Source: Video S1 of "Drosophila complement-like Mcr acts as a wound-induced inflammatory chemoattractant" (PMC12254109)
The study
The authors wound the epithelium of living Drosophila pupal wings (18 h after puparium formation) with a laser, film the macrophages, and test whether the complement-related protein Mcr, made by the epithelium, plays a part in their behaviour.

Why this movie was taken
It compares a control wing (left) with a wing in which Mcr is knocked down by RNAi (right). The RNAi is driven by engrailed-Gal4, only in the posterior compartment of the epithelium, where the wound is made. This compartment is light magenta (upper part, labelled wt or Mcr KD); the other, anterior compartment (lower part, green, labelled wt) is wild type in both panels. Macrophages are bright magenta. Green shows epithelial cell outlines, probably E-cadherin-GFP (the exact genotype is not given here). Confocal stacks of 25 slices, 2 µm apart, were taken every 30 s, starting within 1 min of wounding. The clock shows min:s, 00:00 to 20:00. Scale bar 50 µm.

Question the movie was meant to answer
How do macrophages behave after a wound, and does this differ, if at all, when the wounded epithelium lacks Mcr?

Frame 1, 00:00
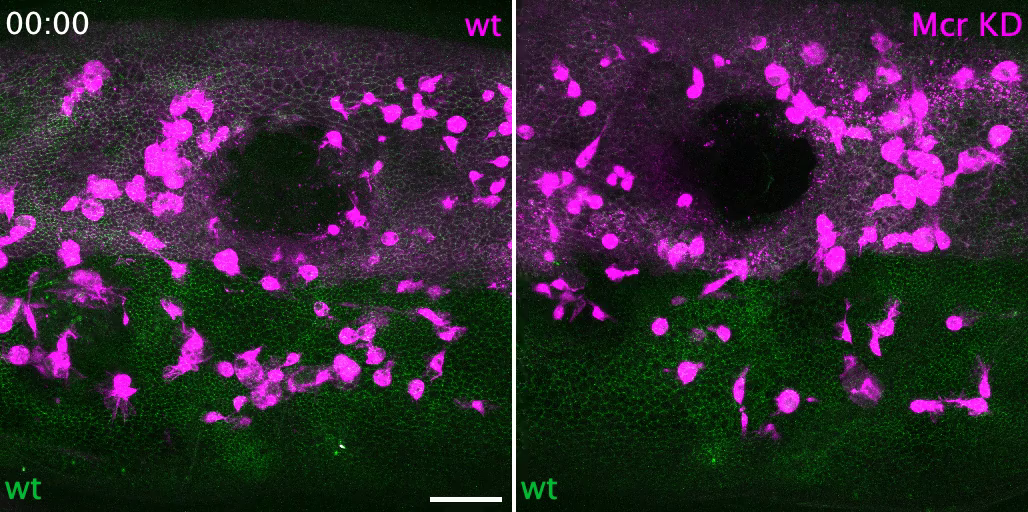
Drosophila macrophages (hemocytes) patrol the haemolymph-filled space between the two epithelial sheets of the pupal wing (PMC4985561), here beneath a sheet sealed by cell junctions. From other work, cells at the margin of damaged epithelium release an attractant that biases macrophage migration toward the wound, where they engulf debris (PMC4985561). Mcr is related to complement proteins but is also a septate junction component (PMC8495938). Its loss could therefore remove a signal to macrophages or alter the epithelium itself. Only the posterior epithelium is knocked down, so the macrophages should keep their own Mcr and the anterior compartment is an internal reference.

The tissue has just been injured: both posterior epithelia have lost their cell outlines over a roughly 90 µm patch, while the surrounding junctional mesh is intact. The macrophages have not yet gathered. Many are rounded, others are elongated or carry fine protrusions, and they are spread through both compartments. A few already touch the wound margins, and the interiors hold almost none. These probably were there by chance, since a minute allows little migration.

Each wing also has a dense macrophage group to one side of its wound, on opposite sides in the two wings, so later arrivals must be judged against these starting positions. The knockdown does not visibly deprive the wing of macrophages.

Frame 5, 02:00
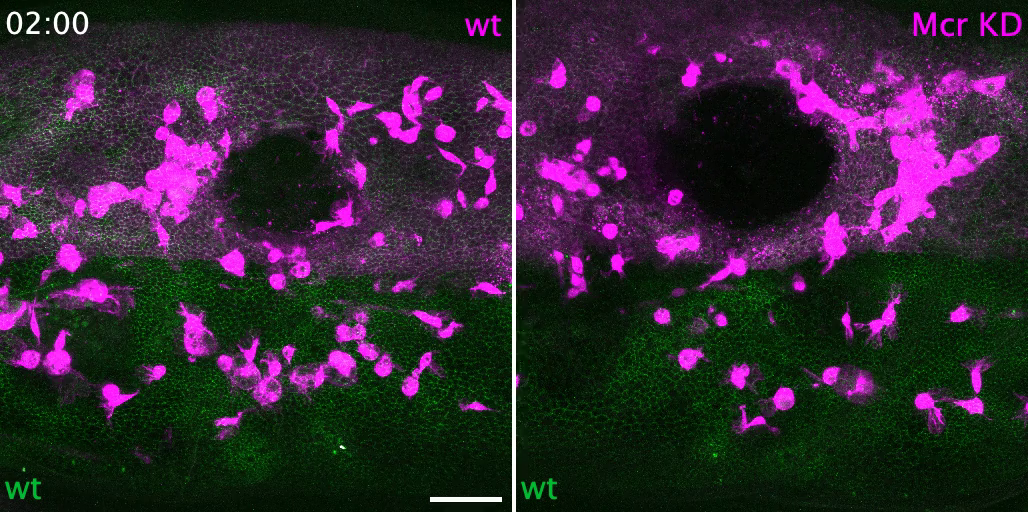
The control macrophages are already turning toward the damage. Those beside the wound press together into a mass that shifts up to its margin, while cells on the opposite side stretch into elongated, polarised shapes along the edge. This is probably an early response to signals from damaged cells; from other work, cytoskeletal polarisation precedes fast migration.

The knockdown macrophages are not inert: within the first minute the large group spreads and draws together into a near-continuous network, probably overlapping cells rather than fused ones. Yet the group makes little net progress toward the wound, and much of the gap that closes does so because the margin moves toward it.

The wounds also diverge. The control gap narrows slightly, whereas the knockdown gap widens steadily to about 115 µm. Tissue recoil, loss of edge cells or weaker epithelium without Mcr could explain this, as could a harsher laser hit. In both anterior compartments the macrophages change shape but mostly stay put. Two minutes is too short to call a recruitment defect.

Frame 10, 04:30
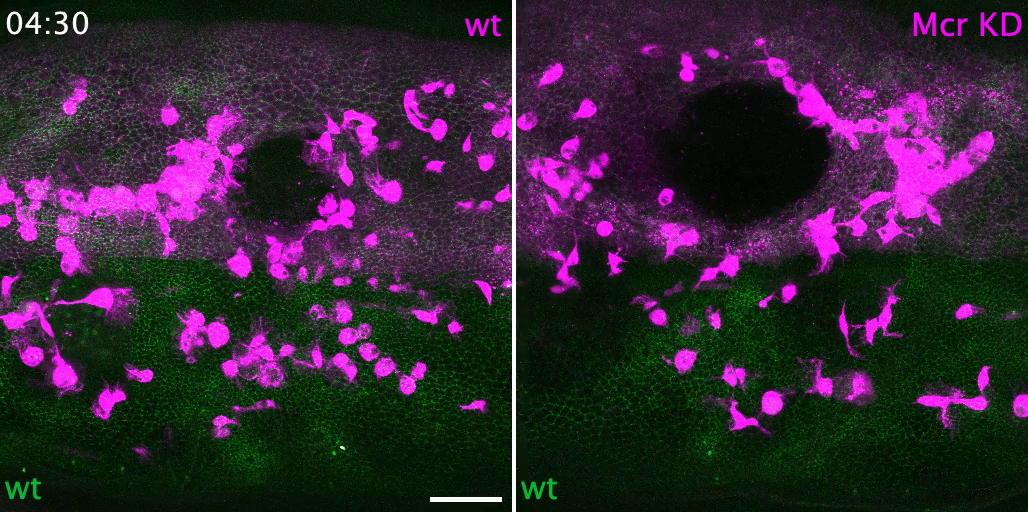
The control macrophages now move from orienting to engaging the wound. Those facing it push fans of fine, probably actin-rich protrusions over the margin, and the mass behind them stays pressed against the edge. Farther back, more macrophages link up behind this mass into a chain, by 04:30 a broad row leading away from the wound. At least one cell from farther out on the opposite side travels inward about 20 µm in 90 s, protrusions leading, which looks like directed migration. Small cells also appear quickly between wound and compartment boundary, perhaps arriving through the haemolymph or from another depth. The wound itself shrinks from roughly 85 to 65 µm, so the closing epithelium brings some of this contact to the macrophages.

The knockdown macrophages still extend and retract processes, so they are motile, but show little net approach. The main group stays set back, the scattered cells on the opposite side barely advance, and none crosses the rim. The wound reaches its greatest size, nearly 120 µm, at about 02:00 to 03:30, then turns to slow contraction, losing about 5% of its area by 04:30. Mcr loss may therefore weaken guidance, repair or both; the larger wound remains a confounder. Anterior macrophages in both wings mostly reshape in place.

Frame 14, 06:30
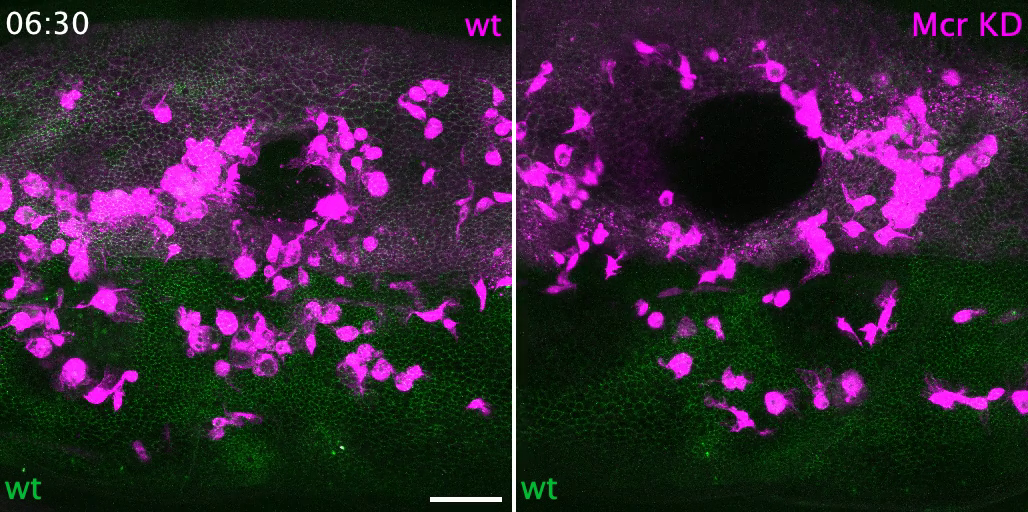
The control macrophages go from probing the wound to spreading into it. A cell on the margin opposite the large mass pushes out a broad, fringed sheet, probably an actin-driven lamella, that grows across the damaged area from about 05:30. At the front of the mass, individual cells loosen and stretch toward the edge, one coming in along the upper flank. Near the lower margin, neighbouring macrophages draw into one compact clump. The mass itself barely advances, and the chain behind it separates from it by 06:30, so engagement comes mainly from the leading cells rather than a stream fed from the rear. The uncovered area shrinks by about a fifth, part of it by macrophage cover rather than epithelial closure.

In the knockdown, the wound goes on contracting, from about 112 to 107 µm across, so repair is delayed but not abolished. The nearby group thickens its link to the rim, yet no macrophage clearly spreads inside and cells on the opposite side still make little headway. Motile cells at the edge that fail to enter suggest a weaker local cue or unfavourable substrate, though wound size still confounds this comparison.

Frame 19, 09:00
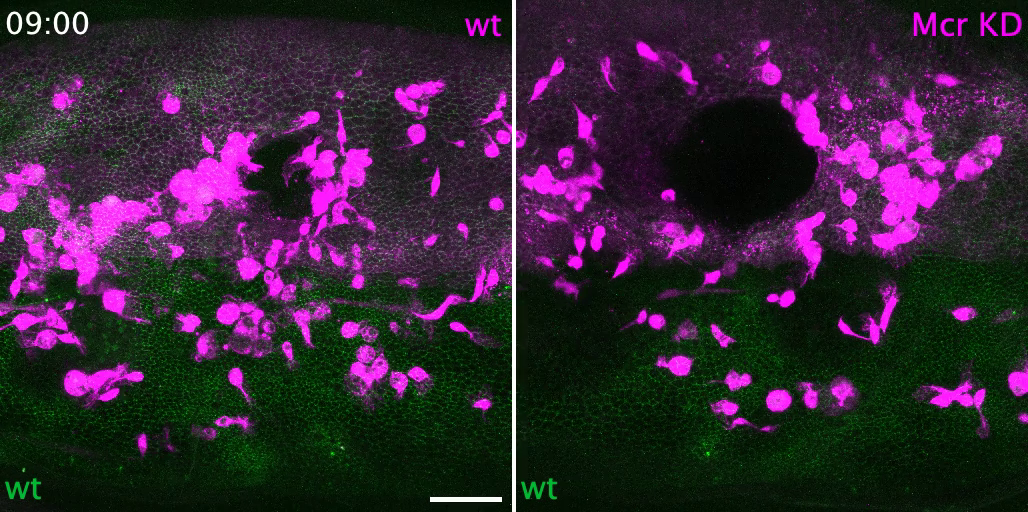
The control macrophages are now converging on the wound from both sides. The leading cells of the large mass push spiky, probably actin-rich processes farther over the damaged area. Opposite them, once-separated cells crowd into a thick band at the margin, including rounded cells that had stood 15 to 20 µm back. Others stretch into spindles beside the upper edge, consistent with polarisation without much net travel yet. The exposed gap narrows, but macrophage cover and epithelial closure cannot be fully separated here.

In the knockdown, the group does the reverse: by about 08:30 the strand reaching the rim breaks up and many of its cells round up or separate. The thickened link noted earlier was therefore transient, not the start of recruitment. One clump stays at the rim, but none visibly spreads inside. The wound still contracts slowly, to about 103 µm, so repair proceeds with few macrophages engaged. Contact that is not sustained suggests a weak attractive or adhesive cue, though altered tissue or wound size could also explain it.

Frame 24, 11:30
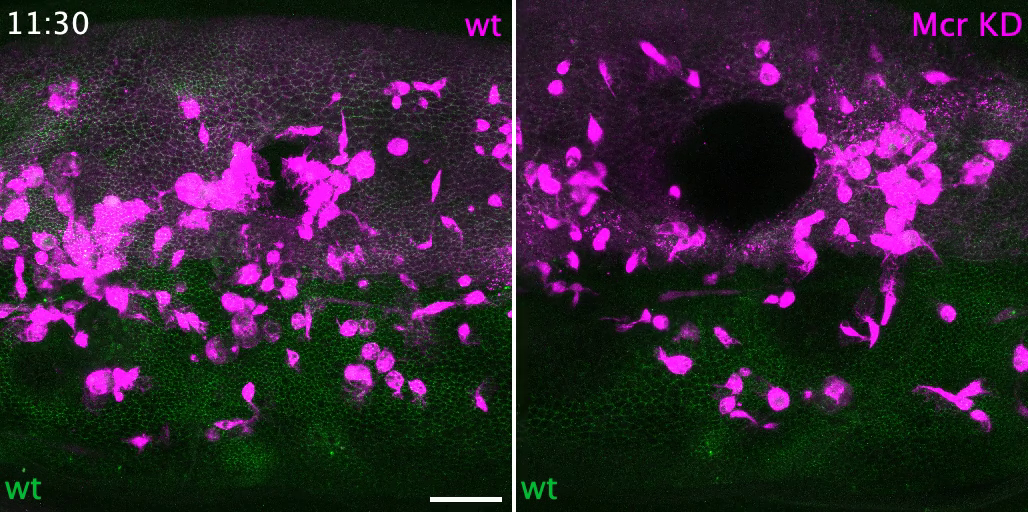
The control macrophages now work as two opposing fronts reaching across the wound, each advancing about 10 µm. The thick band on one margin draws into a near-continuous mass and spreads inward behind a comb of spiky, probably actin-rich protrusions. The facing mass sends one pointed process to within a few micrometres of the opposing front at about 10:00, then fills in behind it with a thin sheet and a similar fringe, and a spindle cell swings round to lie along the upper rim. The uncovered area falls to roughly half, mainly by macrophage spreading, although the epithelium probably contributes. Recruitment is selective: the dense group farther back splays new processes near the compartment boundary without moving toward the wound, perhaps because the cue fades with distance or those cells are held by their neighbours.

In the knockdown, the dispersed group condenses again into a column, and cells between it and the rim spread and partly restore the bridge. The breakup at 08:30 was therefore also temporary. These cells remain adhesive and motile, yet none clearly enters the wound, whose width hardly changes (about 102 µm). This fits poor guidance or entry better than paralysis, with wound size still a confounder.

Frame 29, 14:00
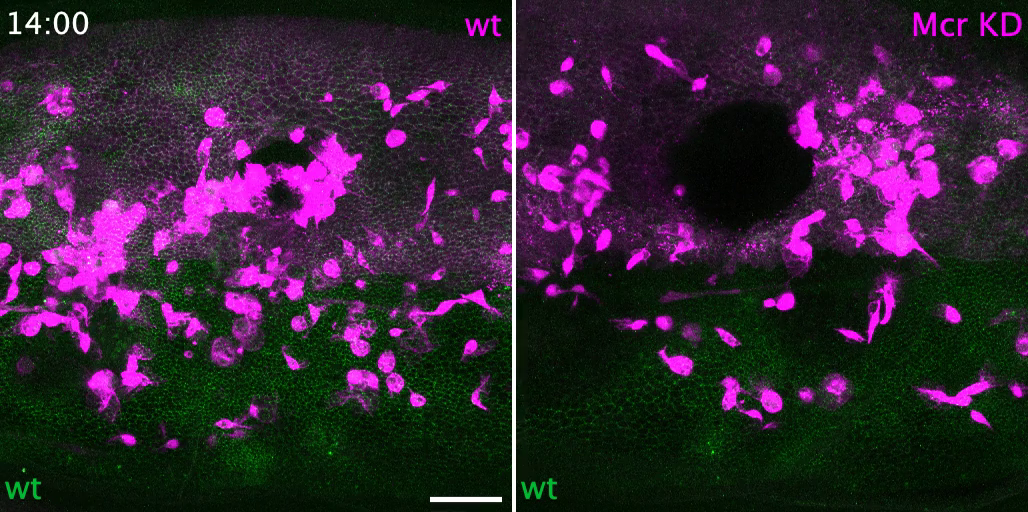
The control macrophages complete a bridge across the wound. Facing processes steadily narrow the gap between the two fronts until they meet at about 13:30, leaving separate uncovered pockets above and below. The opposing band draws neighbouring rounded and spindle cells into a compact mass, while the other front stretches thinner, so coverage comes from rearrangement and spreading as well as recruitment. A rounded cell beyond the upper margin, on the side of the large mass, also moves about 15 µm closer. Contact between the fronts probably aids debris clearance, but is not closure: the spindle cell on the upper rim retracts and rounds up, exposing a junction-free gap still about 45 µm wide.

The knockdown macrophages remain active without entering. Cells between the column and rim flatten and send out processes, and the rim clump persists, bulging only about 4 µm over the edge. On the opposite rim, a rounded cell present from the start has been shrinking since about 04:00 and nearly vanishes by 14:00, having died or sunk out of the imaged depth. The wound stays near 100 µm wide and uncovered. Having cells at the edge is thus not enough for invasion here; a weaker cue or poor substrate remains plausible, with wound size still confounding.

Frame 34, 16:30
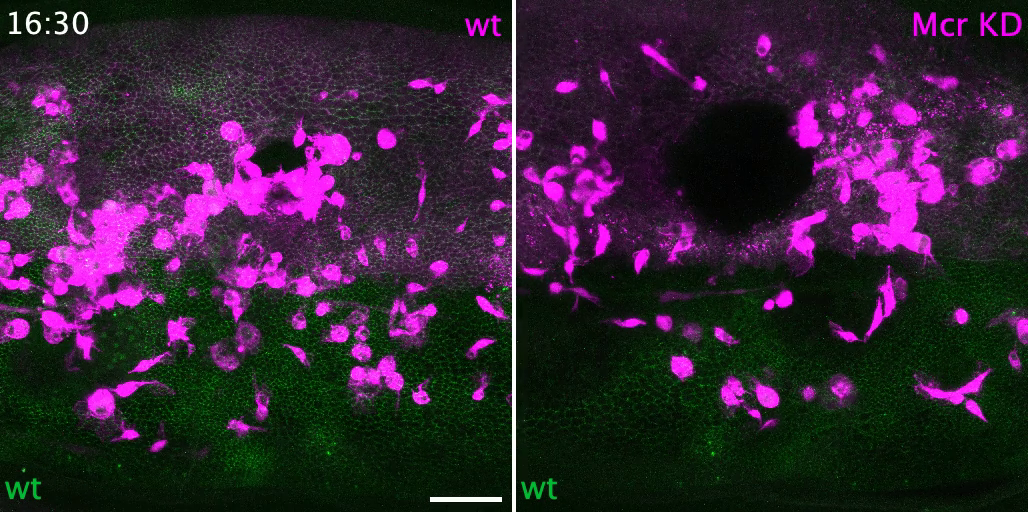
The control macrophages consolidate their bridge into a continuous mass, probably to hold and clear the damaged area. The lower pocket left when the fronts met steadily fills, and the thin bridge broadens. Around the remaining upper gap the cells change partners: a large one peels away from the opposing band and rounds up, then extends a perforated process over the gap, while those on the other flank stretch into a chain joined to the bridge. The gap narrows from about 45 to 38 µm, but its upper epithelial rim barely moves, so most of this gain is again macrophage cover. Recruitment continues weakly: the rounded cell that had been approaching on the side of the large mass moves about 15 µm more and comes up to that flank chain. On the opposite side, one spindle cell reaches a rounded neighbour by 15:30, yet neither enters the wound.

In the knockdown, the flattened cells between column and rim draw back into more compact bodies and the column thickens, so this bridge is loosening again. The rim clump stays put, and the wound stops contracting: it remains about 100 µm wide and its area creeps up by a few per cent. Repeated extension without invasion argues against paralysis and still fits a missing cue or poor substrate, with wound size confounding.

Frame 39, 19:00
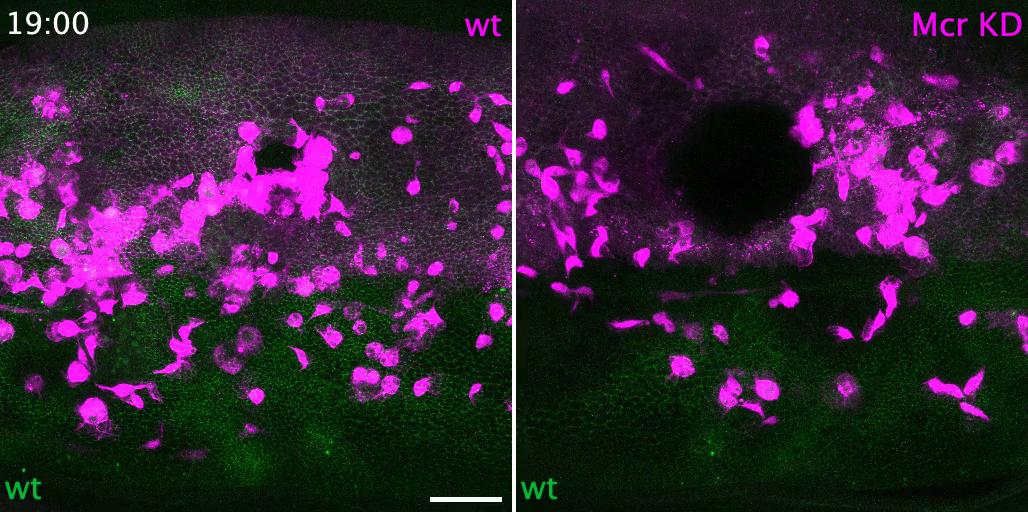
The control macrophages now flank the remaining opening on three sides rather than just bridging it. The large cell that had peeled away from the opposing band moves back toward the gap and joins the cells on that flank, which thicken into a compact column. A small cell spreads along part of the upper rim, but bare epithelium still borders much of that edge. The uncovered gap narrows only slightly, from about 38 to 31 µm, while its upper epithelial edge hardly moves, so these cells are probably tightening their hold on damaged tissue more than the epithelium is closing. Recruitment is levelling off: one late arrival settles at the upper rim beside the large mass, while a rounded cell beyond the opposite margin drifts about 10 µm away, perhaps because the cue is fading or masked by cells already there. Anterior macrophages stretch and link into chains without heading for the wound.

In the knockdown, the loosened bridge partly re-forms as cells beside the column spread and touch. The rim clump stays put, none enters, and the wound remains about 100 µm wide with no further contraction. Repeated remodelling without invasion still suggests poor guidance or substrate, with wound size confounding.

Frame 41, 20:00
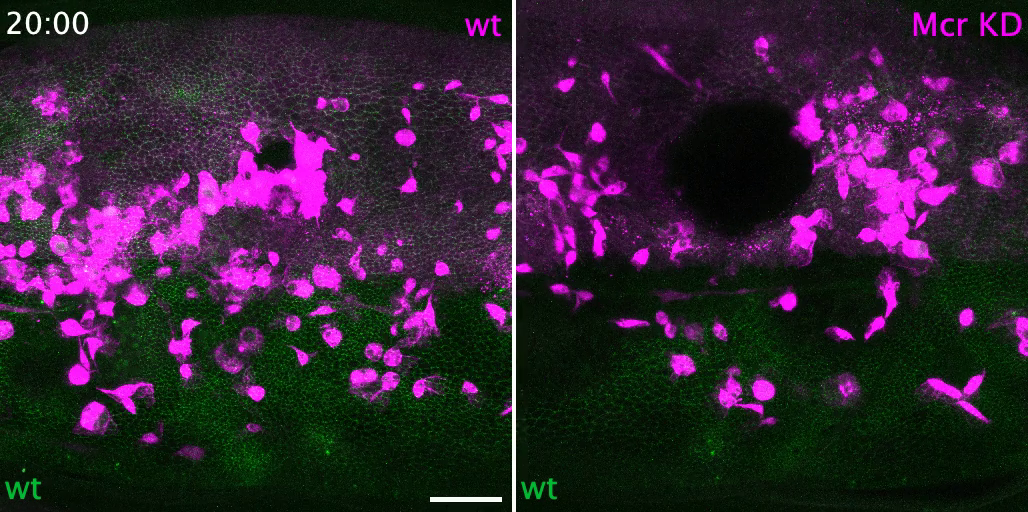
The control macrophages end the movie holding the wound rather than gathering more cells. The small cell on the upper rim draws back into the column on its flank, which sends up a pointed process, so epithelium borders most of the opening's upper edge. The gap narrows only to about 28 µm, the bridge below stays continuous, and the rounded cell beyond the margin stays put, so recruitment has probably levelled off. An anterior spindle cell retracts and rounds up, showing motility without wound-directed travel.

The knockdown macrophages beside the column become more star-shaped, with fine processes toward the rim, but none enters the wound, still about 100 µm wide.

Over 20 minutes, epithelial Mcr loss thus goes with poor macrophage engagement despite active cells nearby. Macrophages cover over two fifths of the original control wound and essentially none of the knockdown one. Mcr may supply or support the cue, but one wing per condition, different starting positions and divergent wound sizes leave indirect effects through the epithelium possible.

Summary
Macrophages beneath the pupal wing epithelium detect local damage, polarise, move to the wound and spread over it, probably to clear debris, while the epithelium contracts the gap. Both wings begin with wounds of about 90 µm, almost free of macrophages.

The control macrophages press against the margin by 02:00. By 04:30 they extend probably actin-rich fringes over it as the wound shrinks to about 65 µm. Cells converge from both sides by 09:00, the opposing fronts each advance about 10 µm by 11:30 and they meet at about 13:30. They then consolidate, with cover levelling off at over two fifths of the original wound and an opening of about 28 µm at 20:00. Much of the later gain is macrophage cover, not epithelial closure.

In the knockdown, the wound widens to nearly 120 µm by 02:00 to 03:30, contracts slowly until about 14:00, then stays near 100 µm across and re-expands by a few per cent in area. Its macrophages repeatedly cluster, separate and extend processes; some stay at the rim, one there fades from view, and none visibly spreads inside. Anterior macrophages in both wings mostly reshape without heading for the wound.

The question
The movie answers partly. Wild-type macrophages polarise, converge and bridge the wound (04:30, 11:30, 16:30, 20:00). Around Mcr-deficient epithelium they remain motile but scarcely approach, and none invades (same frames), although many start nearby (00:00). The difference between these two wings is clear. Because the knockdown is in the epithelium, the result fits epithelial Mcr supplying or supporting a cue that guides macrophages or permits their entry. It does not show that Mcr itself is the signal: there is one wing per condition, starting positions differ, and the knockdown wound enlarges early, so altered tissue or a harsher laser hit remains possible. Two outside facts narrow this. In wild-type wings the attractant comes from the wound margin and its total strength grows with circumference (PMC4985561), so a larger wound alone should not attract fewer cells. In companion movies from the same study, another Mcr-knockdown wound also stays open with few macrophages entering, whereas those over wounds lacking Nrx-IV or Cora, two other septate junction proteins, do gather.

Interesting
1. The wounds diverge within two minutes, before macrophages cover either, so macrophage absence is unlikely to be the initial cause; in other work, removing macrophages did not hinder re-epithelialisation of such wounds (PMC4985561). Mcr loss may alter tension or repair. The divergence is clear, its cause uncertain: the companion Mcr-knockdown wound is already larger than its control in its first frame and grows only slightly in the first minutes, yet also fails to close, while the Nrx-IV and Cora wounds shrink. Test with replicate matched wounds, laser-recoil measurements and restoring Mcr to the knocked-down epithelium.

2. The knockdown posterior epithelium carries more fine puncta than the control, about 1.7 times the density at 00:00 and 1.3 times at 20:00, and few lie in its own anterior compartment. They could be epithelial vesicles, dying-cell fragments or macrophage debris. Distraction of macrophages by them seems less likely, because a companion Nrx-IV-knockdown wing is similarly speckled beside its wound and macrophages still gather there, though its macrophage label is nuclear. I am fairly sure of the puncta, not their identity. Test in unwounded wings with caspase, membrane and endosomal markers.

3. A control chain forms behind the front mass from about 03:00, separates from it by 06:30, and becomes a dense group near the compartment boundary from about 08:00, away from the wound, that persists to 20:00. It could be a reserve, cells held by mutual adhesion, or haemolymph-borne arrivals caught there. The accumulation is clear, its link to wounding uncertain. Test by photoconverting and tracking macrophages, with unwounded controls.

